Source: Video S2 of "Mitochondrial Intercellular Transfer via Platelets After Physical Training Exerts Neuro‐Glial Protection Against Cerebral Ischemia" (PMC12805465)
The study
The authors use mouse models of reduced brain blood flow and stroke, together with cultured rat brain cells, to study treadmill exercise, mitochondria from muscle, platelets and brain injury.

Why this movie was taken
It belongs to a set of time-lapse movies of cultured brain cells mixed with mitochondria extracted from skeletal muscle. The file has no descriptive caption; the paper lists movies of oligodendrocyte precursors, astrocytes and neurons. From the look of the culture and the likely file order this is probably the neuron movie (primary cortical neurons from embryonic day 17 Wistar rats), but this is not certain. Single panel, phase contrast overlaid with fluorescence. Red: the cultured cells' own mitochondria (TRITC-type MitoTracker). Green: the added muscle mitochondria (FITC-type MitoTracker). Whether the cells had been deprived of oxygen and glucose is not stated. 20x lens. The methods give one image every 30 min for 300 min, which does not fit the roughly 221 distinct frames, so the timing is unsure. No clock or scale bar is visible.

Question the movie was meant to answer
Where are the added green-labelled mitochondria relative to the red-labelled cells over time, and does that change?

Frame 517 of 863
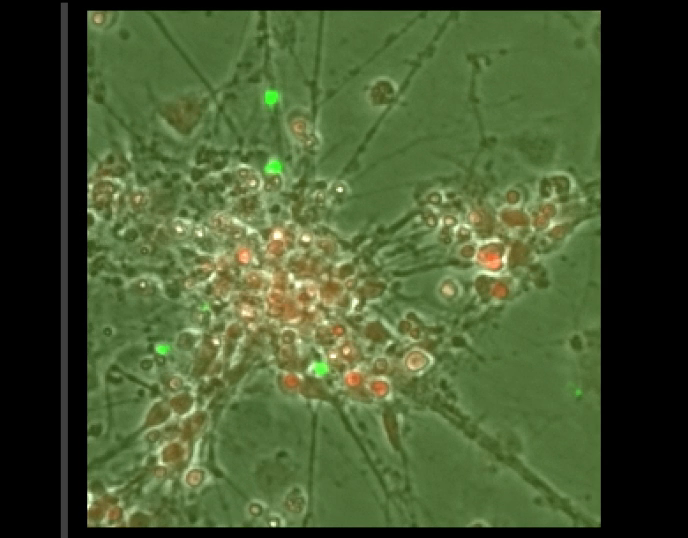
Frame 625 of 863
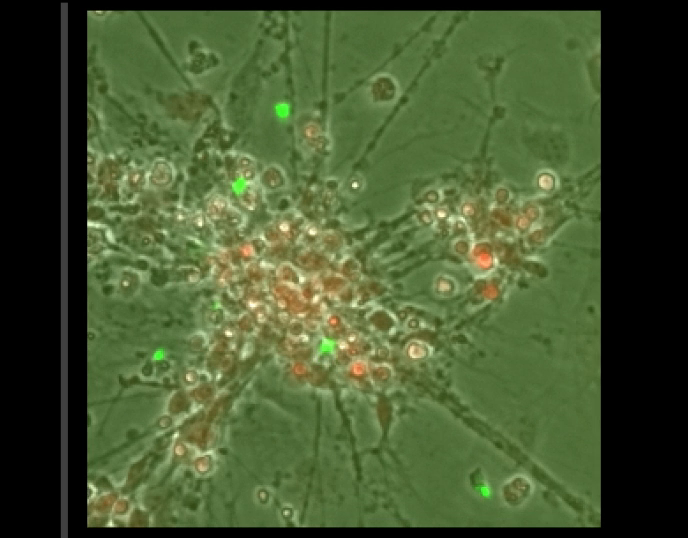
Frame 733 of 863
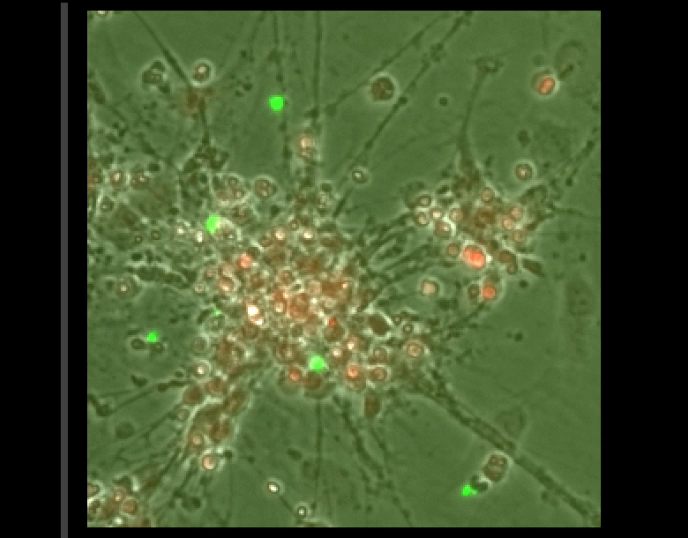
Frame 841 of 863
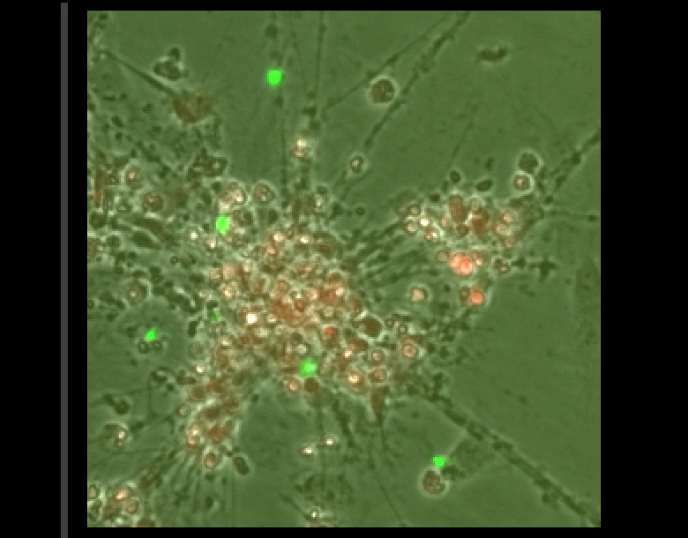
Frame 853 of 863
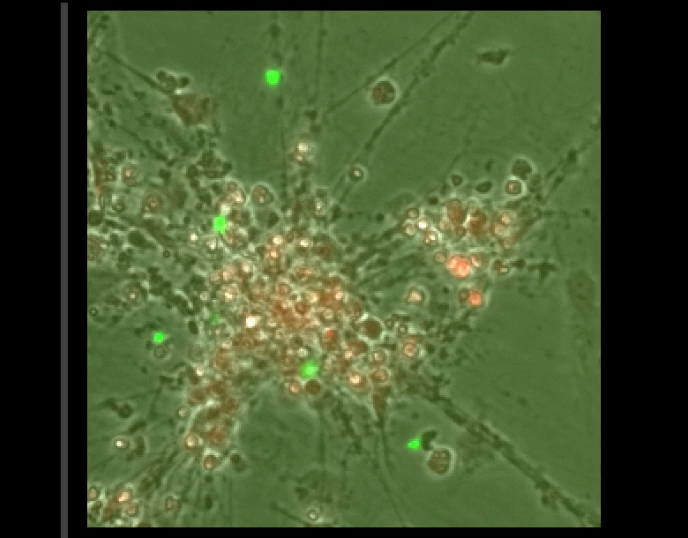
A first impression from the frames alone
A donor body travels with a dark body and an orbiting granular body: fast, then stalled, then fast again toward the clump. Seen: the donor body enters with a dark partner and moves inward until about frame 658. It then holds almost the same place until about 804 while the granular body changes side around it, and moves inward again through 828, 841 and 853. Inference: this stop-and-go with a maintained contact fits a motile phagocyte (probably microglia) handling donor material better than steady drift. Sticky debris rolled by medium flow is still possible. If it is a phagocyte, clearance by an unlabelled cell would be a fate of donor mitochondria that an overlay aimed at neuronal uptake could miss.

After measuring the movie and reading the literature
Added mitochondria clump shuffles with cell debris
In one event, a bright clump of added muscle mitochondria moves, slows and moves again while stuck to a dark speck and on and off touching a rounded red body; a thin flat cell lies nearby, but the film does not show that any cell is moving or clearing it.

The needed tests come first. Naming a phagocyte needs a glial marker, depth and an actin block; none can be done on this file. The test that could be done, whether a carrier and the clump move together, came out against the claim for the clump. This is one event in one movie, with no repeat in the two companions.

What is seen: a green clump of added muscle mitochondria enters open ground touching a dark speck in 25 of 25 exposures and close to a rounded body. It averages 13.1 px per exposure outside the reader's stall window and 5.3 px inside. Shuffled steps give p = 0.003, but circular shifts that keep runs give p = 0.125, so the stop-and-go is modest evidence. The group backs out once before coming in. The rounded body is apart from it in 8 of the 9 exposures 595-691 and touches in 14 of 14 afterwards. The side change comes as the slow phase ends.

The rounded body is a weak candidate phagocyte: round, haloed, red-labelled in 6 of 6 exposures tested, and never seen to take the clump in. A rounded or dying cell fits as well.

The first reader missed a thin flat cell lying by the neurite bundle in 25 of 25 exposures. Its edge or process meets the group in about three. It jumps 40 px at 799-811, when the rounded body also steps 22 px and the group swings, and its step size predicts the rounded body's next step (rho 0.70, one of nine correlations, hand-marked). But the clump moves only 2.4 px at that jump, does not follow the cell in size or direction (rho -0.16; r -0.12 and 0.06), makes its first run while the cell is nearly still, and its last run after the cell's centre has stopped. Loose holding by this cell is a possible reading, not a shown one.

Passive sticky debris is almost as likely. One donor-free debris trio moves more, with unrelated steps (rho -0.12, n = 20), which argues against a field-wide flow but not a local one.

The paper uses the movie for entry into neurons; Figure 6C arrows a different clump and the supplement has only a general legend. Flat astrocytes gathering dead cells in culture are known (PMC3312890). What is left as new is small: one clump of donor mitochondria belongs to a debris group. Whether it is being cleared is untested.

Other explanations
(1) Passive sticky debris moved by local flow, convection or jostling, about 35%. FOR: donor-granular steps are hardly related (rho 0.21, p 0.32; component r 0.20, 0.37), no carrier motion matches the donor, and 1 donor-free debris trio in the same field moves more (hand-read, 26 px per exposure; 20 steps compared). AGAINST: that trio shares neither step size (rho -0.12, p 0.62) nor direction (r -0.20, -0.29) with the donor, and its phase means run 22, 32, 13 px. This argues against a field-wide flow only; 1 debris control cannot exclude local flow.
(2) The granular body is a motile phagocyte (first reader), about 10%. FOR: contact resumes at 703 and lasts 14 of 14 exposures. AGAINST: round and haloed with no visible leading edge; gap in 8 of 9 exposures at 595-691; red-labelled; donor never seen inside it. Red label alone does not exclude a phagocyte, since all cells in the dish may take the dye.
(3) The flat cell is microglia clearing donor material: a part of the best reading, undecidable here.
(4) Stage drift or splices: excluded, bundle shifts are small.
About 15% is left for causes not considered.

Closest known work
Nearest: PMC3312890 (opened, passages). In mouse neural culture, 'sunny side up' astrocytes stick to free-floating dead cells by their processes and gather them; many stay attached at one day before ingestion. Same: flat cell beside rounded bodies on open ground. Differs: they showed gathering and ingestion by time-lapse, confocal and EM; here neither is shown, and gathering of the donor is not supported by co-motion. Left as new: only that 1 clump of added muscle mitochondria is part of such a debris group.
PMC3326704 (opened, passages): added nanoparticles in mixed neural culture go mainly to microglia; different cargo, no carriage.
Not opened: PMC12298701 (muscle mitochondria added to HT-22 cells), PMC12615998, PMC8926840.

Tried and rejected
Corrections to my first version: it said the flat cell nearly stays put until 799 at 2.5 px per exposure; that holds only to 655, and it is 5.0 px for 667-799 (12 steps). It said the second run begins when the flat cell crosses; true for the granular body, but the donor starts two exposures later. It used the donor-dark distance as evidence, which the tracker's search radius makes circular. It said red was lower in the dark body; the ratio test does not support that.
Also rejected or limited: right-region registration (dominated by moving cells); automatic track of the upper-left trio (jumped to a neurite, replaced by hand reading); automatic granular position at 859 (read by eye) and dark position at 667 (approximate). A red rounded body near a flat cell at upper right was seen but its co-motion was not tested, so it is not counted. S1 (astrocyte movie): a donor clump comes to touch a red cell; S3: donor beside a cell and one brief contact with a dark body.

